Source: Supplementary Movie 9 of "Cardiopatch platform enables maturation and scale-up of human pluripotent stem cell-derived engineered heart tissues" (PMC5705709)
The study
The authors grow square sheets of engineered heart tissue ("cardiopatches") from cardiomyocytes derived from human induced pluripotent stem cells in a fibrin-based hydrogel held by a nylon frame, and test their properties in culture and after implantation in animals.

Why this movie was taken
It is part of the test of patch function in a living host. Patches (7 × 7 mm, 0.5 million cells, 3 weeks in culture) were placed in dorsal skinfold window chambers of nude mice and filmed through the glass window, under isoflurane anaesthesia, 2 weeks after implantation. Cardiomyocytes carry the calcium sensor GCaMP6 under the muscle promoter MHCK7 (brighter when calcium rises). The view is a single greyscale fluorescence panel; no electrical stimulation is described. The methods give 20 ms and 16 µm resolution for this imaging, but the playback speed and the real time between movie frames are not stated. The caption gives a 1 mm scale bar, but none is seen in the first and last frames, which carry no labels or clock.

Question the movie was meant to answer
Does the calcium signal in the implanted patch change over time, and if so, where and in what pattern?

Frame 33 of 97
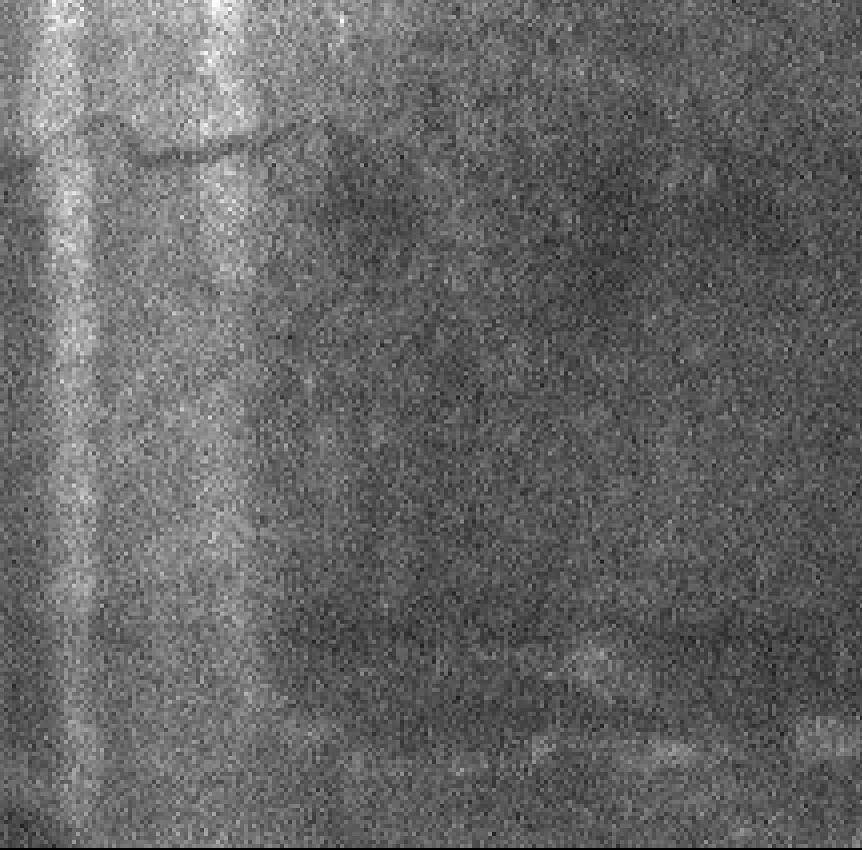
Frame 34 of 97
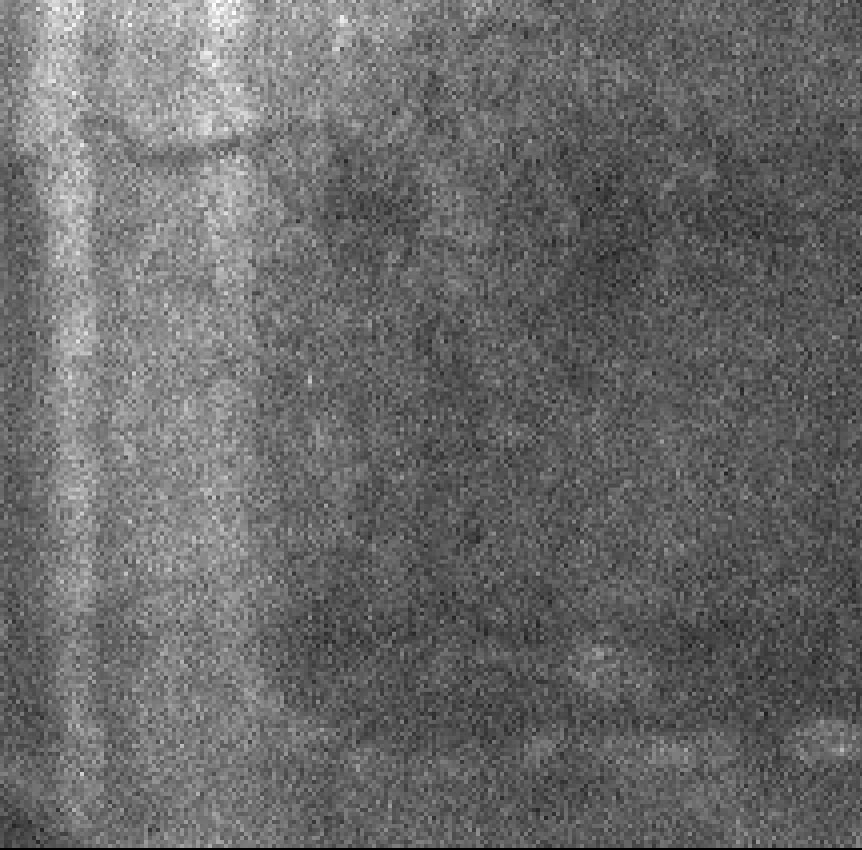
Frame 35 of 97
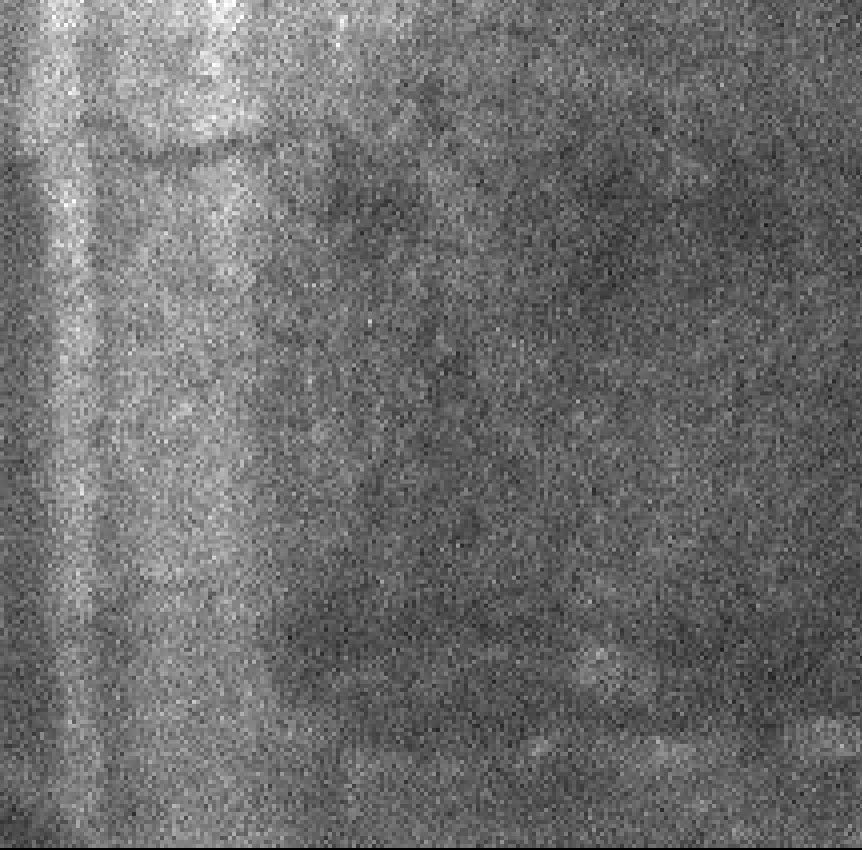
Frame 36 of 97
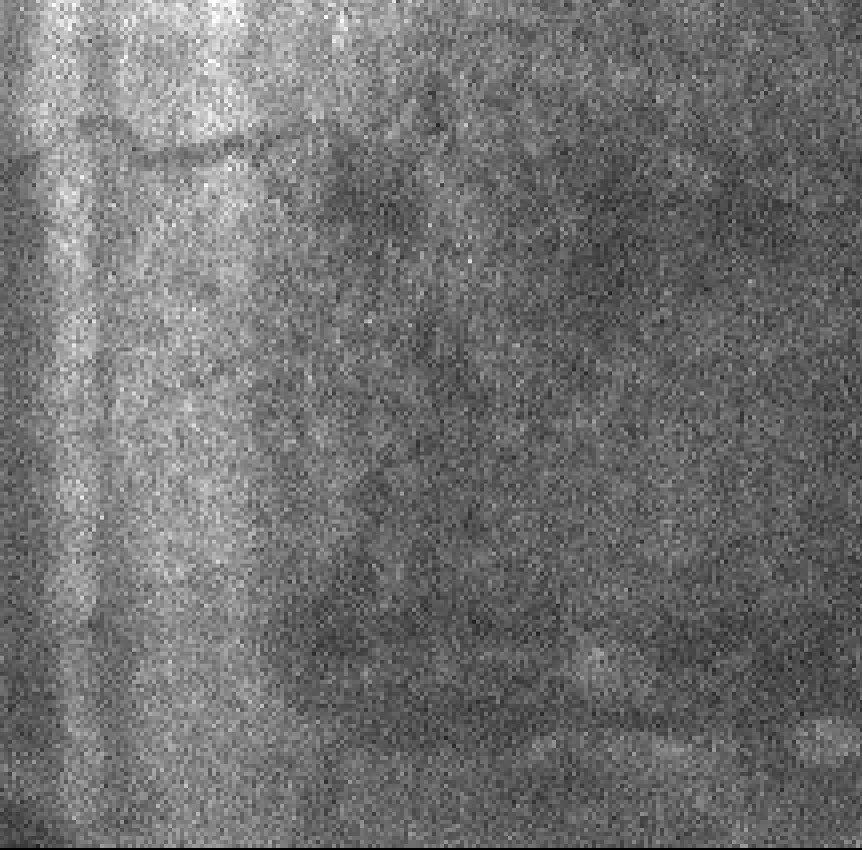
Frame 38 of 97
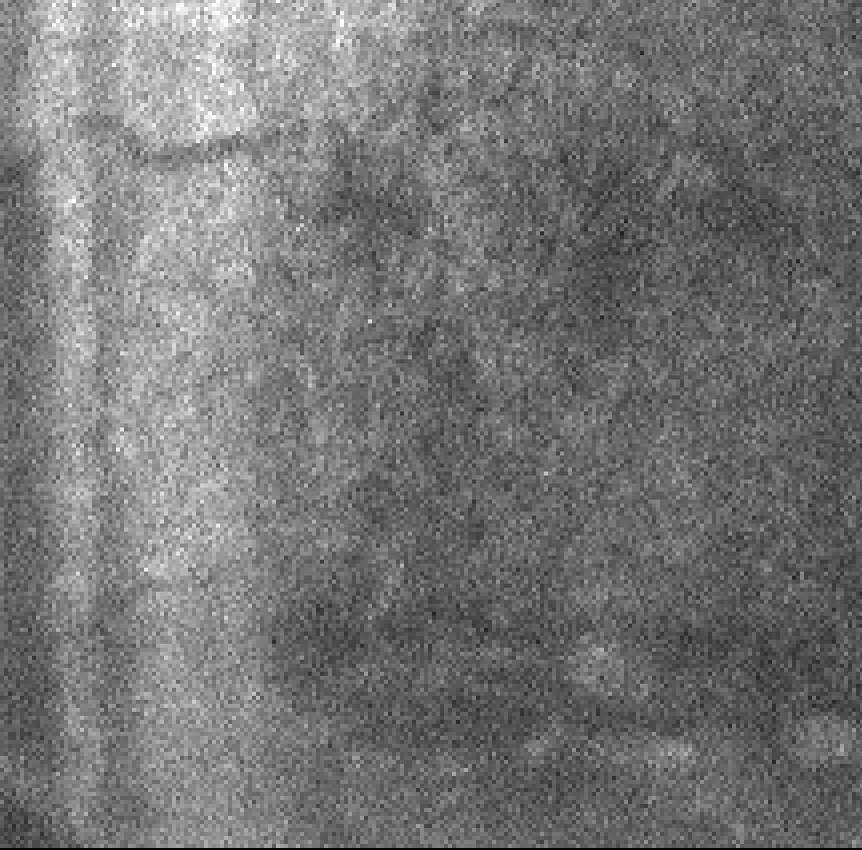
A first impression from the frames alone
Muscle starts together, but the strip crests and recovers before the sheet. Seen: GCaMP6 rises in both regions within about one frame. The strip levels off at about frames 42-44, while the sheet climbs until about frames 44-47. By frame 49 the strip holds about 72% of its peak rise and the sheet beside the inner band about 90%. Both then fall with a similar time constant. A conduction delay would shift the onset as well, so the difference lies in how long calcium supply lasts. Inference: action potential duration or calcium release is graded from the frame side into the interior, perhaps because anchored muscle carries a different load, has a different cell mix, or is better or worse perfused. In coupled tissue, a repolarisation gradient sets dispersion of refractoriness, which matters for arrhythmia risk in a graft.

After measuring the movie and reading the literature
Calcium pulse ends sooner along patch's left border
In the one beat filmed in one implanted lab-grown human heart-muscle patch, the whole field lit up within about one camera frame, but a strip along the left border peaked and recovered roughly 40-60 ms before the neighbouring sheet and 75-110 ms before the far interior, for reasons not tested.

The limits come first. This is one beat in one patch at one border, with no voltage and no second beat, so any cause is untested. The lower border does not follow the same rule: texture near it peaks earlier than mid-sheet at x>400 but does not recover half-way earlier.

Within that, the observation is confirmed. All regions reach 10% of peak at frames 31.6-31.8. The left strip peaks at 42.5, the sheet beside the inner band at 44.3 and the far sheet at 46.2-46.6; half-recovery runs from 52.6 to 57.4. The near sheet lags the strip in 12 of 12 row bands for both measures, and the far sheet lags the near sheet in 12 of 12. Mean peak lags are 2.09±0.06 and 3.73±0.06 frames, about 42 and 75 ms at 20 ms per frame. Timing steps near the inner band and keeps grading across the sheet, so the reader's two zones are too simple.

Display scaling cannot explain it, since the strip dims while the far sheet still brightens. Pixel noise is uncorrelated between frames, and in-plane motion is at most about a pixel. Scattered light was the serious worry. Local texture, which diffuse light cannot carry, keeps the order: near later than strip in 6 of 6 bands, far later than near in 5 of 6, with pooled peaks of 43.3, 45.5 and 47.3. Conduction would take about 14 ms to cross the field. The onset test recovers a planted lag of that size but finds the sheet slightly early (-0.14 and -0.17 frame). Half-rise is late by 0.39-0.67 frame, so a small delay during the rise remains.

The best reading is a shorter calcium signal in the strip, in this beat. Load alone fits poorly, as trabecular time to peak did not depend on load (PMC9762964). Sensor buffering stays open: peak time is weakly tied to amplitude. Perfusion, cell mix, thickness, temperature and electrical coupling are untested, and so is arrhythmia risk.

Movies 3 and 7 show voltage duration spreads of about 30-55 ms in two cultured control patches, without a consistent edge rule. Moderate recovery gradients in these patches are therefore ordinary.

The paper calls the flashes synchronous, plots one trace and reports three-region amplitude, not regional timing. Fig. 6g says 1 week for what looks like this recording; the movie caption says 2 weeks. The nearest paper opened reports an action-potential gradient longer toward anchors (PMC13710728), the opposite direction. What is left as new is one measured beat.

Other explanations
1. Conduction delay as the whole cause (3%): crossing 4.1 mm at the paper's 28.5 cm/s takes ~14 ms (0.7 frame); the 10% onset shows no such lag. It could account for the half-rise shift, not the 2-4 frame peak and half-fall shifts.
2. Scattered light or background as sole cause (4%): one common waveform cannot yield two, and texture timing keeps the gap. It does blur the map: columns fit strip-plus-far mixtures with small but visible residuals, so part of the smooth gradient is optical.
3. Motion (8%): corner up to ~1 px, sheet ~0.4 px; a planted 2 px shift read 1.25-3.05 px, so the motion measure is rough. Vertical motion cannot be tested.
4. Sensor saturation or buffering (15%): half-fall is unrelated to amplitude inside the sheet (rho -0.04), but peak time is weakly related (0.24); strip against sheet cannot be tested because resting light is not sensor alone.
The next two are biological or environmental causes of a real duration difference, so they sit inside the 70%:
5. Electrotonic effect of activation order: usually lengthens duration near the early site (PMC3792354). Movie 7 ctrl shows it (367 ms at the stimulated corner, 338 ms at the far side). The wave origin here is unresolved.
6. Temperature gradient in the chamber: untested.

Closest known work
Nearest, opened: PMC13710728, post-anchored human engineered heart tissues with voltage/calcium mapping; control tissue has a clear action-potential-duration gradient, LONGER toward the anchored heads. Same: a duration gradient in anchored human engineered muscle. Differs: opposite direction, voltage, field-stimulated, in vitro, strip-shaped.
PMC3792354 (opened): activation sequence shapes action potential duration in rat hearts, with local lengthening at insertion sites. Differs: native heart, voltage.
PMC9762964 (opened): in rat trabeculae load changes the calcium time course, but time to peak is load-independent; here time to peak differs, so load alone fits poorly.
PMC4498815, PMC8410032 (search openings only): implanted human engineered myocardium; no edge-to-interior duration map mentioned.
PMC5705709 (source, opened).
Left as new: a calcium-duration difference between border strip and sheet in a living implanted patch, seen in 1 beat of 1 patch.

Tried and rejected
A ring around all frame edges: rejected. The lower-border sheet shows earlier peaks at x>400 but no earlier half-fall, and the lower frame border itself is too weak for texture timing (peak sd 4.6-11.8 frames).
Vertical gradient along the strip (raw bottom earlier): weaker in texture (peak 42.0 top, 43.3 middle, 41.9 bottom), not claimed.
Straight-line onset extrapolation: gave -0.78 and -1.24 frames, biased by rise shape; replaced by threshold onset with a planted-shift control. Texture onset at 10% is too noisy to use (sd 0.4-0.6 frame).
Movie 3: 5-95% duration 304-358 ms, centre 349 and outermost 334 ms, but the right edge is longest. Movie 7 ctrl: almost no centre-edge difference (357 vs 354 ms). First Mega analysis mixed beats and was discarded; redone, 363-405 ms outside the incomplete corner block, longer on the early-activated side.

